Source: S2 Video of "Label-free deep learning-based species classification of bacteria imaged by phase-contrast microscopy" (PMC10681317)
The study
The authors load four bacterial species into the narrow traps of a microfluidic chip, film them by phase contrast without stain, and train neural networks to tell the species apart from single frames or time-lapses, at full and reduced image resolution.

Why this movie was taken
It is the E. coli example (strain K12 MG1655) of four, one per species. One trap was filmed with a 100x oil objective, one frame every 2 min for about an hour (32 frames). No fluorescent marker is shown; the colours appear to be a false-colour scale of phase-contrast intensity. About 22 narrow panels sit side by side. They appear to show the same trap downsampled to different pixel sizes, coarsest at left and finest at right (the paper uses widths of 3 to 52 pixels); the far-left panel seems to be a pixel-shuffled version. The panels are not labelled. Whether this trap received antibiotic is not stated. No scale bar or clock.

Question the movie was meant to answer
What cell features and changes over time can be seen in the trap at each image resolution?

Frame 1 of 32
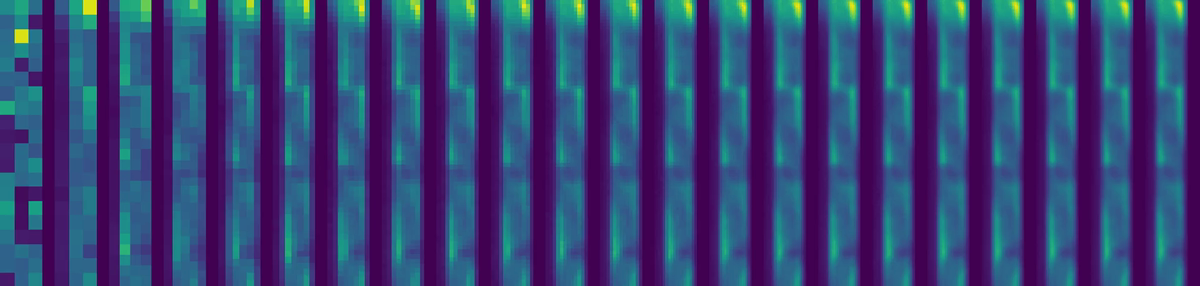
This is a short file of *E. coli* K12 rods confined in a trap little wider than one cell. Each rod keeps its width nearly constant and lengthens by inserting new peptidoglycan along its side wall. An FtsZ ring then directs septum building at midcell, and two daughters separate. In rich, warm medium, E. coli can double in 20 to 30 min, so an hour could span a generation or more. In such traps, growth pushes neighbours along the channel and out of its open end. Contrast comes from the cells' dense cytoplasm, which delays light more than the medium does. The experiment asks how much of this shape, packing and growth survives as the same trap is sampled more coarsely.

The trap already looks occupied along most of its length. In the finer panels, elongated bodies lie end to end, and the light margins beside them switch sides at a step about a third of the way down, probably a junction between slightly offset cells. A less distinct break lower down could be another junction or a developing septum. The brightest end is probably cell-free medium or trap-edge halo. In the coarsest panels these boundaries merge, and shuffling destroys cell order. Growth and viability cannot be judged from one frame.

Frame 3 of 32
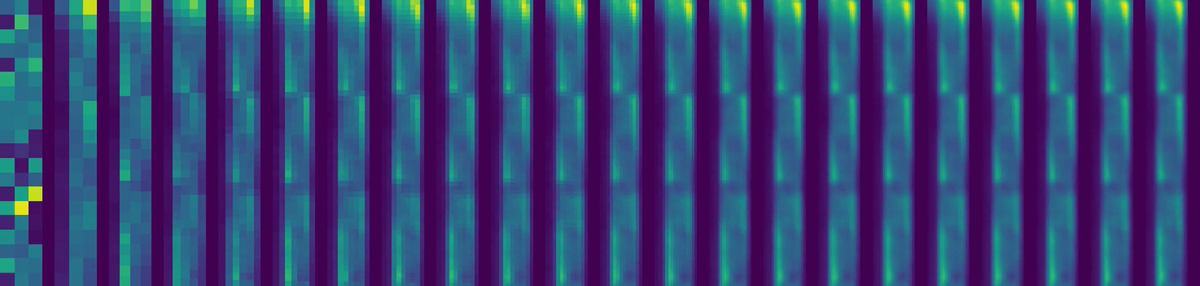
The cells are growing, and the file is moving away from the bright end of the trap. Over these 4 min the first junction shifts only slightly, the next break about twice as far, and the lowest boundary farthest. This graded displacement is what elongation along the file predicts, because each rod carries its own growth plus that of the rods behind it; simple sliding would move all boundaries equally. The segment between the first two boundaries lengthens by roughly 8 to 10%, compatible with doubling in about half an hour, although blurred edges make this rough. Turgor-stretched walls are presumably taking in new peptidoglycan.

The first rod also changes its lean. In the last 2 min its inner end swings across the channel, so that the light margin there switches walls, while its outer end and the middle rod stay put. A rod in a slightly wide channel can tip like this as growth pushes on it. No new division is clear.

The bright end stays put, so it is probably the trap's inner end; chips of this design carry a physical stop there that holds the cells but lets fluid pass (PMC12416834). Even the coarser ordered panels retain some boundary shift; the shuffled panel's flicker is not cell movement.

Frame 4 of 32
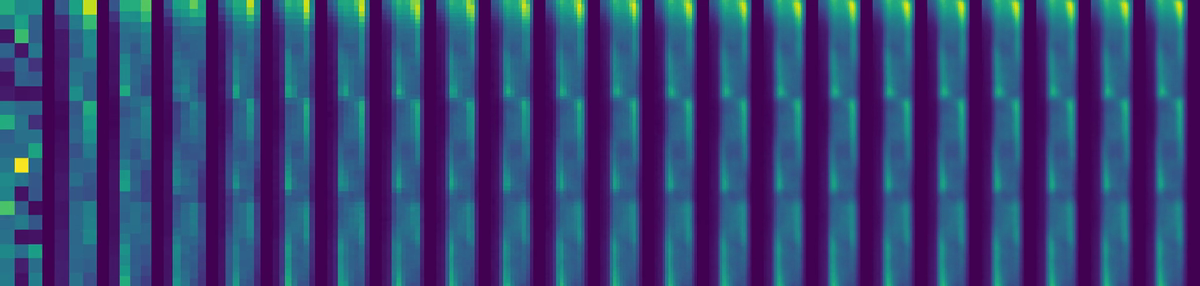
The rods keep elongating and pushing the file outward, with no new division resolved. In the finer panels, the first junction moves slightly away from the fixed bright end and the next break moves about twice as far. The segment between them has therefore lengthened by roughly 5% in 2 min, close to the earlier estimate and again suggesting doubling in about half an hour. Turgor and side-wall peptidoglycan synthesis presumably drive this growth.

The light margin lies on one side near the start of the middle segment and on the other side near its end. That pattern suggests a rod slanted across a channel with a little spare width, so the stepped junction may reflect neighbouring poles leaning against opposite walls. A darker patch midway along the segment persists, but does not establish a septum.

In a coarse ordered panel, the second break advances one pixel while the first holds, so downsampling turns smooth elongation into uneven steps.

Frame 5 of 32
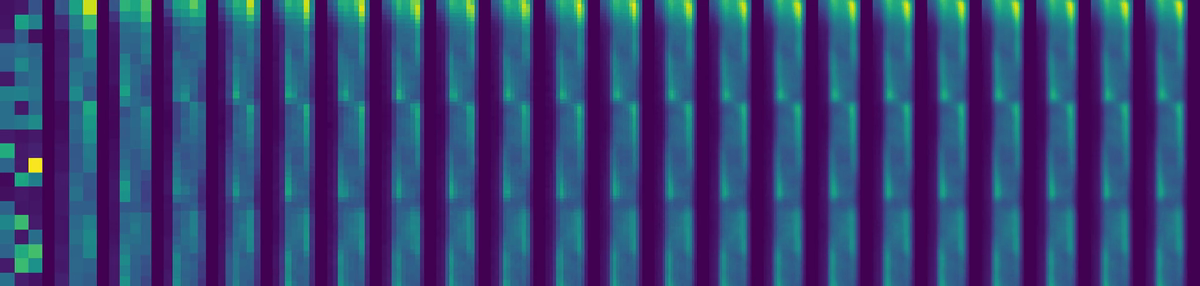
Elongation continues at about the same pace, now apparently in both of the first two segments. In the finer panels, the first junction moves a little farther from the fixed bright end, and the second break moves about twice as far. Each segment therefore gains roughly 4 to 5% of its length, as expected if neighbouring rods grow at similar rates and push in series. Steady growth like this argues against strong inhibition so far, though it does not rule out antibiotic exposure. The rods presumably keep adding side-wall peptidoglycan as cytoplasmic mass accumulates.

The darker patch midway along the middle segment is no sharper, and no constriction is visible there, so it could be uneven cytoplasmic density, such as the nucleoid layout, rather than a septum. No division is resolved.

In the coarsest ordered panel, the second break advances one pixel while the first holds; one panel finer, both advance. The intervening growth is thus lost or preserved depending on pixel size.

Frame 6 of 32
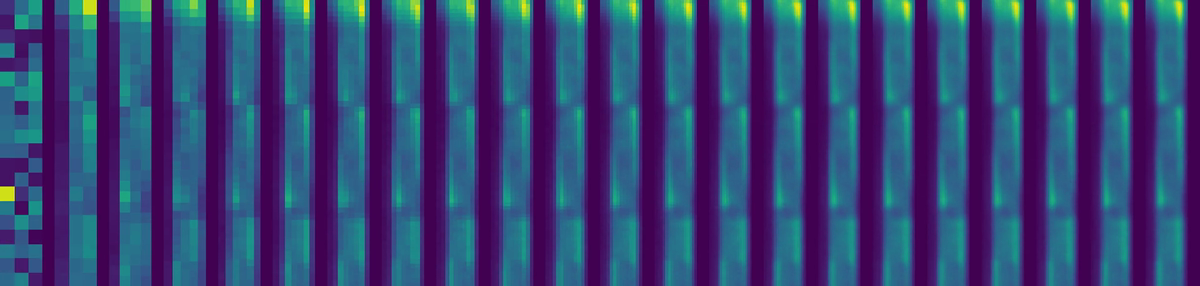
The file keeps elongating outward, with no sign that either of the first two rods grows faster than the other. In the finer panels the first junction moves slightly from the fixed bright end, while the second break moves about twice as far or a little more. The two sides of the stepped junction shift by different amounts, so the split between the rods is uncertain; each probably gains about 4 to 5% in these 2 min, which still fits doubling in about half an hour.

The light margin at the outer end of the first rod has faded, and so has the pale line that crossed the junction there. The first rod's pole has probably shifted toward the channel's midline or begun to overlap its neighbour's, although a change in focus could look similar. No new constriction or division is resolved.

The coarsest ordered panel keeps the second break in the same pixel row while the first junction starts to advance, the reverse of the last interval; one panel finer moves the second break by one.

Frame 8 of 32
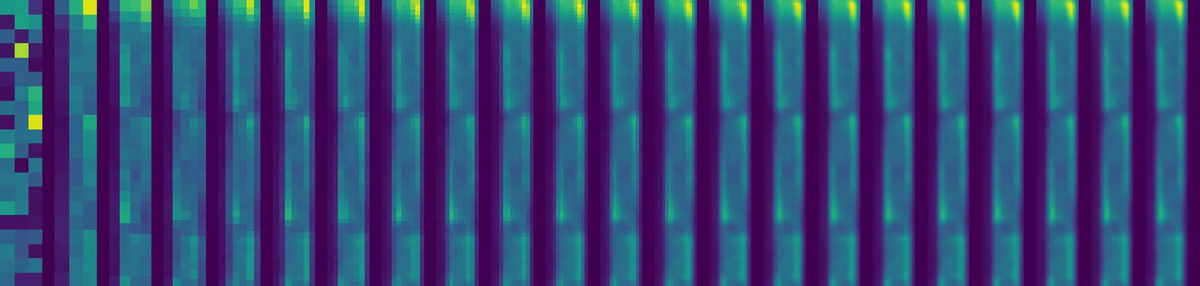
Both inner rods are elongating at similar relative rates, and the junction between them is taking on a different look. Measured from the fixed bright end, the second break moves about twice as far as the first junction, and over 4 min each of the two segments gains roughly 7 to 8%, suggesting doubling in about 35 min. The third rod's outer junction has already left the view, so its length cannot be measured; a switch of its light margin from wall to wall still travels outward with it.

The first junction, crossed by a pale line when filming began, is now crossed by a dark one like the second break. New poles that round up and overlap as they lean to opposite walls could make this change. The first two rods may therefore be sisters whose separation was finishing at the start, though their division was not seen.

The darker patch travels outward with the middle rod and stays near its midpoint, so it belongs to the cell rather than the trap. It may reflect nucleoid arrangement; without pinching there, a septum is not supported. The first rod's light side margin has lengthened, probably because the rod is swinging back across the channel.

The second-coarsest ordered panel follows the middle rod's outer end by one pixel each frame, so some growth timing survives there.

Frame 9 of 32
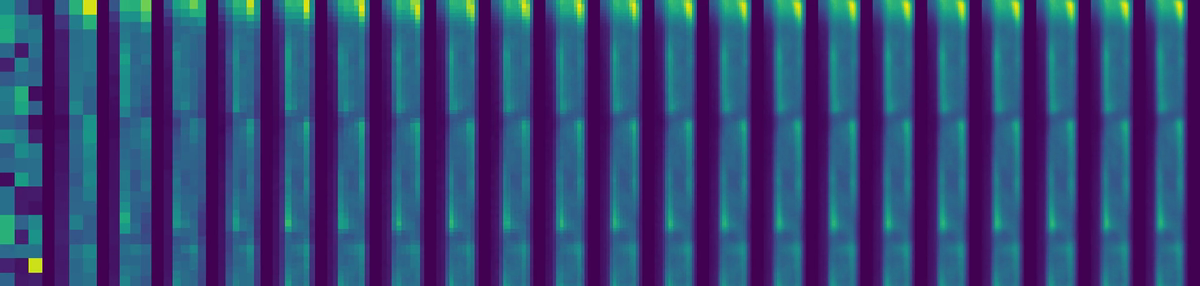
The rods keep elongating and pushing the file outward, with no division resolved. In the finer panels, the first junction moves a little away from the fixed bright end and the second break about twice as far. Each of the two segments therefore gains roughly 4%, compatible with doubling in 30 to 35 min and giving no sign of strong growth inhibition. Equal relative growth in neighbours is expected if both insert side-wall peptidoglycan in proportion to their length.

The darker interior of the middle rod shows no pinching, so constriction has either not begun or is too shallow to resolve.

In the two coarsest ordered panels, the light margin near the middle rod's outer end advances one pixel while its inner start stays put, exaggerating the rod's real elongation.

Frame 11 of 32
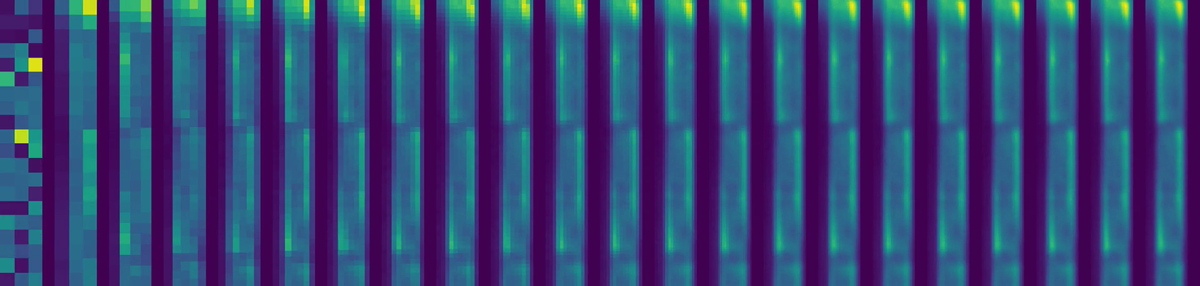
The rods keep elongating in series, and the middle rod shows the first faint sign of a division site. From the fixed bright end, the first junction shifts by roughly half as much as the second break, and together the two segments gain about 9 to 10% in 4 min, which suggests doubling in about 30 min.

Near the middle rod's midlength, close to the darker patch, small light spots now face each other on the two side margins, with a barely visible line between them in the last frame. Septal peptidoglycan synthesis guided by FtsZ could be starting to draw the envelope inward there, opening small gaps by both walls, but the line is still weak.

A bright spot has also built up on the first rod's side margin, nearer its inner end than the junction. It barely moves outward while the junction does. It has no matching notch or crosswise line, so a slight bend or tilt could explain it as well as a constriction could. Division is not established in either rod.

The second-coarsest ordered panel keeps the first rod's spot as one brightened pixel, while the coarsest loses it.

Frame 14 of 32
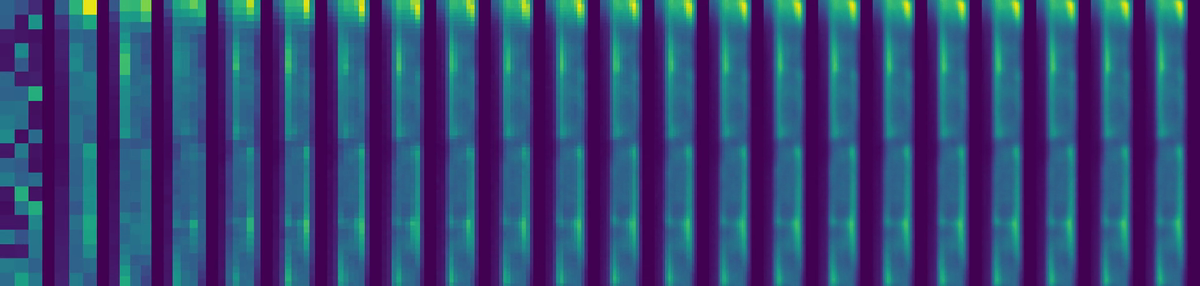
The middle rod is now clearly constricting near its midpoint, so division is under way there. Over these 6 min, the faint crosswise line sharpens into a light band across the rod, with a bright notch at one side margin, and both travel outward with the cell. FtsZ-guided septal peptidoglycan synthesis is presumably drawing the envelope inward, leaving less dense cytoplasm across the waist. The two halves remain in line, and separation is not established.

Elongation continues during constriction: the first segment and the inner half of the middle rod gain roughly 10 to 15%, still compatible with doubling in about 30 to 35 min. The middle rod's outer junction and the neighbour beyond it have been pushed out of view.

The first rod's side spot lengthens but lags behind its growth. By the last frame a very faint line and a weak light spot on the facing wall appear at the outer end of the lengthened spot, so a second, later constriction may be starting there; tilt or wall contact is not excluded.

The third-coarsest ordered panel reduces the middle rod's notch to one bright pixel; the coarsest loses it.

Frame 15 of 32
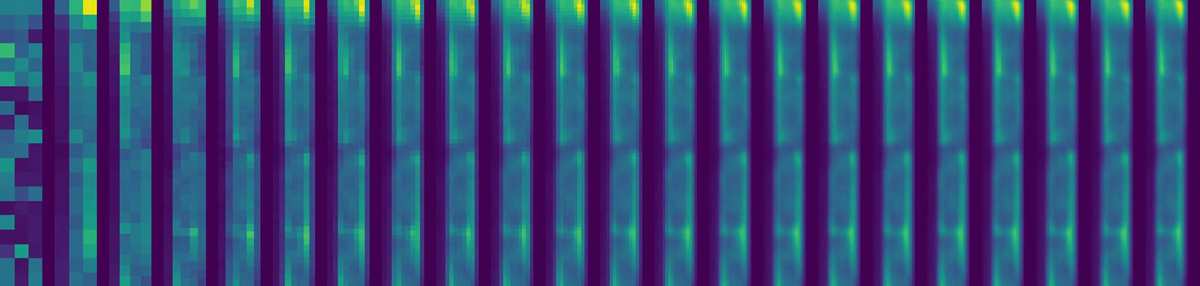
The first rod now appears to be constricting too, so the two visible rods are probably close together in their division cycles. The faint light band across it near midlength, at the outer end of its bright side spot, has become clearer, with a light spot on the facing wall. That is where FtsZ-guided septum synthesis would draw the envelope inward. The band is still weak, and tilt is not ruled out.

The middle rod keeps its crosswise band and side notch as both move outward, which supports continuing constriction; its halves remain in line and separation is not resolved. The first rod and the inner half of the middle rod each gain roughly 4 to 5%. Elongation therefore continues while septa form. Similar timing fits the earlier suspicion that the rods are sisters, but their shared birth was not seen.

In the two coarsest ordered panels, the first rod's new band survives as one brighter pixel on the side opposite the spot, and the junction advances one pixel.

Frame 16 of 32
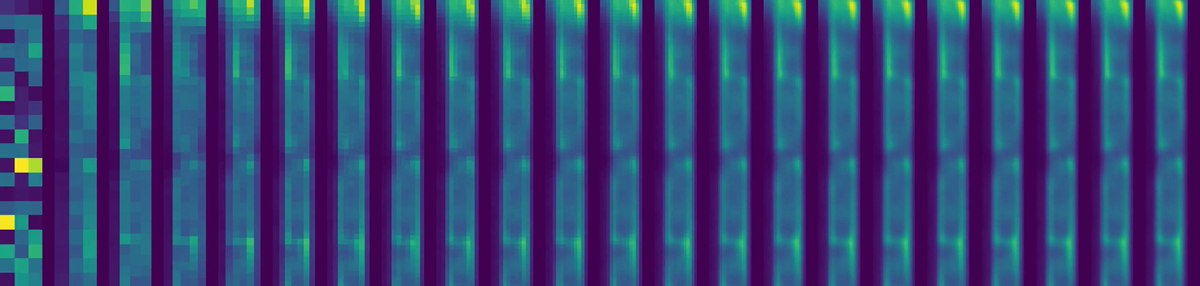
Both rods go on constricting while they elongate, and the case for a septum in the first rod is now stronger. Its crosswise band persists, looks slightly clearer, and has moved outward a little less than half as far as the junction beyond it. A division site carried near midcell should do this, whereas a mark fixed to the trap would stay put, though tilt is not fully excluded. FtsZ-guided septal synthesis is probably narrowing the waist as side-wall growth lengthens both halves.

The middle rod's band crosses most of its width and travels farthest, as expected for a site carried by both rods' growth. The first rod and the inner half of the middle rod each gain about 4 to 5%, so constriction has not visibly slowed elongation. Separation is not resolved in either.

The second-coarsest ordered panel still shows the middle rod's band, advanced one pixel. The coarsest spreads its notch over two dimmer pixels.

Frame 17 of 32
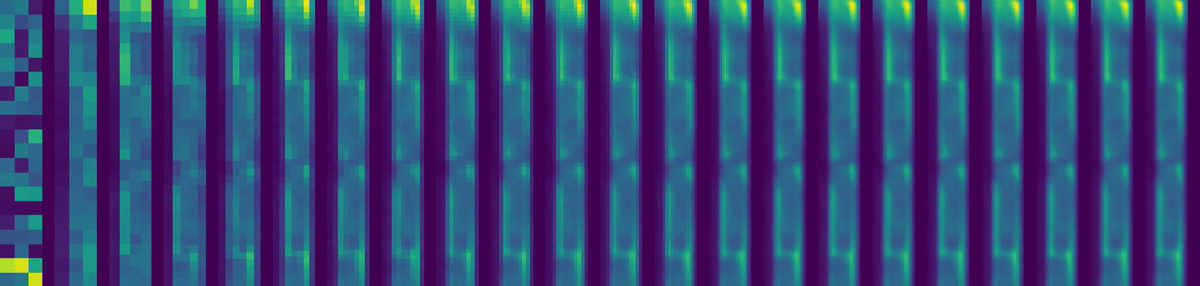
The two constricting rods are starting to bend at their division sites, which suggests that their septa are now deep enough to act as hinges. In the middle rod, a light margin now runs along the opposite side of the inner half from the earlier notch and ends at the crosswise band. The first rod's outer half likewise gains a light margin across from its side spot, so the margins step at both bands, as they do at the cell junctions. The halves are no longer in line as in earlier notes. Growth pressure along the file is probably pushing them toward opposite walls of the slightly wide channel. Separation is still not proven, and a whole-rod tilt could contribute.

Elongation continues without slowing: the first rod and the inner half of the middle rod each gain roughly 6 to 7%, within the error of earlier rates.

The second-coarsest ordered panel keeps the middle rod's new lean as a brighter column of pixels, although its crosswise band is nearly lost.

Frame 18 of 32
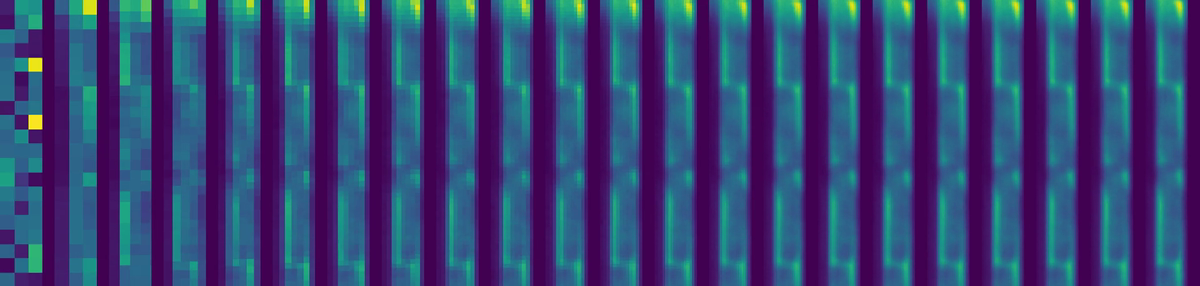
The first rod's halves lean further apart at their division site as both rods keep elongating. The light margin along its outer half strengthens on the wall opposite the inner half's margin, and the crosswise band between them is now as strong as the middle rod's, so the first rod's constriction has nearly caught up. The hinge-like offset was therefore not a one-frame tilt. Deep septa presumably let growth pressure bend the rods there, and the halves are probably close to becoming separate daughters, but whether the septa have sealed is not resolvable.

The old junction between the two rods looks different from these new sites. It is crossed by a dark line between light spots on opposite walls, where the older, rounded poles probably overlap, whereas each new division site is crossed by a light band.

The first rod's band moves least, the junction nearly twice as far, and the middle rod's band farthest. Overall gain is about 4%, near the earlier pace, so late constriction has not visibly slowed growth.

The coarsest ordered panel now concentrates the junction into one bright pixel, where it previously spanned two dimmer ones.

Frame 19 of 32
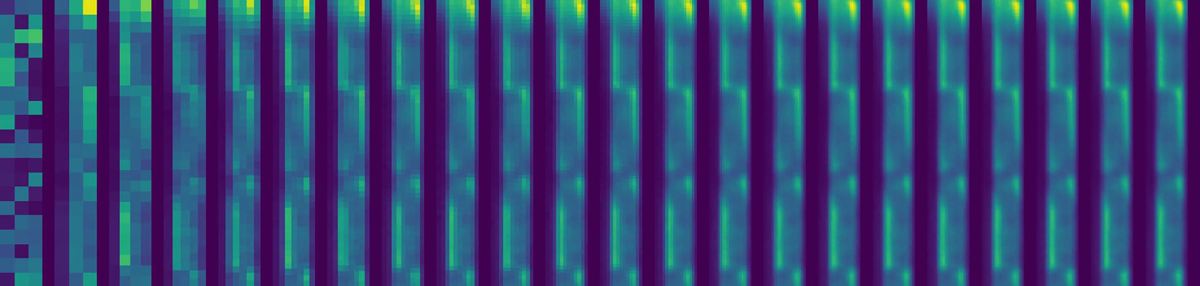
The middle rod's two halves now seem to be parting at their division site. Its crosswise band, nearly straight 2 min ago, slants as its end on one wall moves outward much farther than its end on the other, and a compact light spot appears beside the start of the outer half. New poles that round up as amidases split the shared septal peptidoglycan, and then slide past each other under growth pressure, would look like this. A small tilt could too, and sealing cannot be resolved.

The first rod's band stays strong and fairly straight, with its halves still leaning against opposite walls, so it is probably a few minutes behind. It moves outward about half as far as the old junction, whose dark crossing and light spots have not changed. The first rod gains about 4%, within the scatter of earlier intervals.

The second-coarsest ordered panel now retains the first rod's band across a full pixel row; the coarsest spreads the junction over two pixels again.

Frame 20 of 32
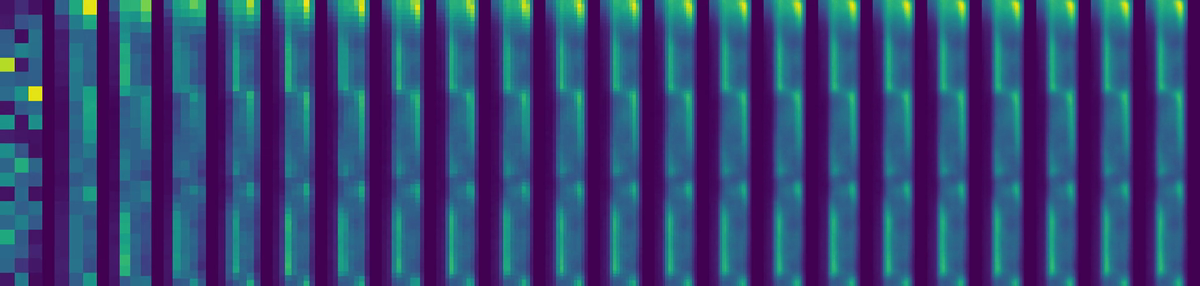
Both rods keep elongating, and the middle rod's outer half has now been pushed almost entirely out of view. From the fixed bright end, the first rod's band moves least, the old junction nearly twice as far, and the middle rod's band slightly farther still. Overall gain is about 3 to 4%, so growth has not visibly slowed.

The first rod's halves still lean against opposite walls on either side of a strong, nearly straight band. This persistent offset fits two nearly independent daughters, while the middle rod's slanted site suggests that its poles are further apart; neither septum can be shown to have sealed.

The old junction keeps its dark crossing and its light spot beside one wall without a clear change, so its older poles are simply carried along by the growing file.

The coarsest ordered panel again gathers the junction into one pixel, while the second-coarsest now spreads it over two.

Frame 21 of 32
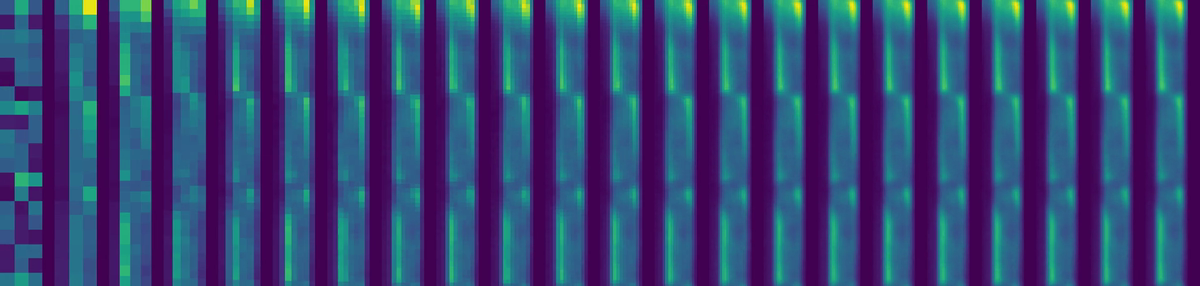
The first rod's two halves now appear to be separating further at their division site as elongation continues. Its crosswise band, nearly straight across the rod 2 min ago, now slants between the opposite walls and is fainter, and a rounder light spot marks the wall beside the start of the outer half. The middle rod's site made the same change about 4 min earlier. New poles that round up as amidases split the shared septal peptidoglycan would leave such a wedge and could slide past each other under growth pressure. A small tilt could look similar, and sealing remains unresolved.

The slant comes from unequal movement at the two walls: the start of the outer half moves outward as far as the old junction, while the end of the inner half's light margin hardly moves. Overall gain is about 3%, within earlier scatter. The middle rod's division site has been pushed to the edge of view, so its final separation will probably not be seen.

The coarsest ordered panel moves the start of the outer half's margin by one pixel while the junction holds; the second-coarsest loses the crosswise row but keeps the side-to-side step.

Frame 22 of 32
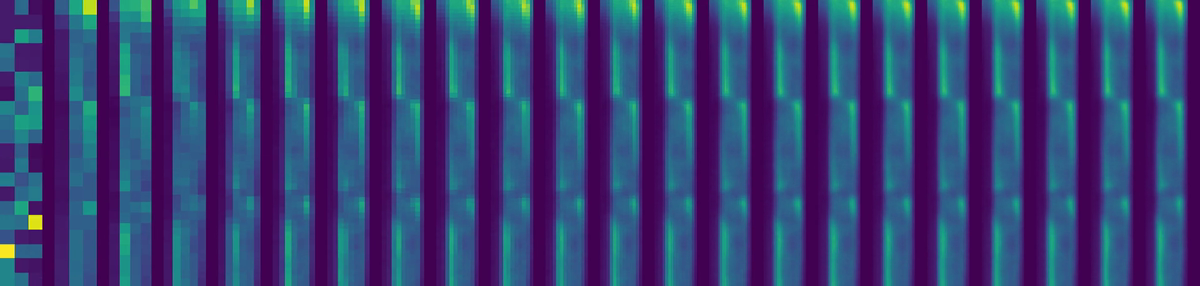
Both halves of the first rod keep elongating at similar rates, as two nearly independent daughters would. Measured from the fixed bright end, their division site moves outward about half as far as the old junction, so each half gains roughly 5%. The slanted band and the light wedge beside the outer half persist and travel outward together, which supports parting poles over a one-frame tilt, though sealing is still unresolved. About 16 min have passed since a line first showed across this rod. In other fast-growing E. coli, constriction becomes visible only after about 60% of the cycle (PMC5391129), so with doubling in about half an hour separation should be near or complete.

The middle rod's band has left the view, leaving only its inner half.

The two coarsest ordered panels each move the junction one pixel, and the second-coarsest moves the margins flanking it by one as well. The shuffled panel's new bright pixels are not cell change: the number of its brightest pixels varies from frame to frame while the ordered panels hold theirs steady, so it seems to be drawn at random rather than merely reordered.

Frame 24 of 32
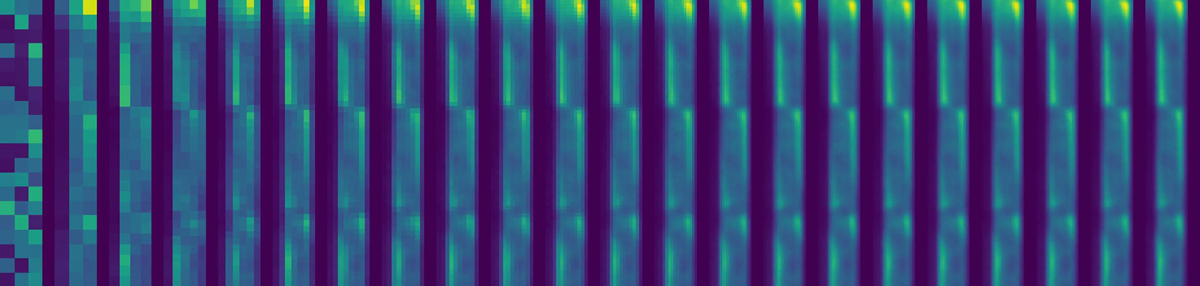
The first rod's two halves keep elongating as near-independent daughters, at about the earlier pace. Their division site moves steadily outward from the fixed bright end over both intervals, and the old junction moves almost twice as far. Together the halves gain roughly 10% in 4 min, compatible with doubling in about half an hour. The inner half may gain slightly more, but its blurred pole makes that uncertain.

The opposite-wall margins persist through every frame, at a step at least as sharp as the old junction's. The slanted light band between them is weakening, while the margins on either side of it stay strong. This fits a shared waist being replaced by two rounded poles, although sealing is still unproven. Neither half shows a new constriction, as expected if young cells must first add length and replicate and segregate their chromosomes before FtsZ drives another septum.

The coarsest ordered panel advances both the division site and the old junction by one pixel, spreading each over two pixels on the way. It therefore makes graded growth look like uniform sliding.

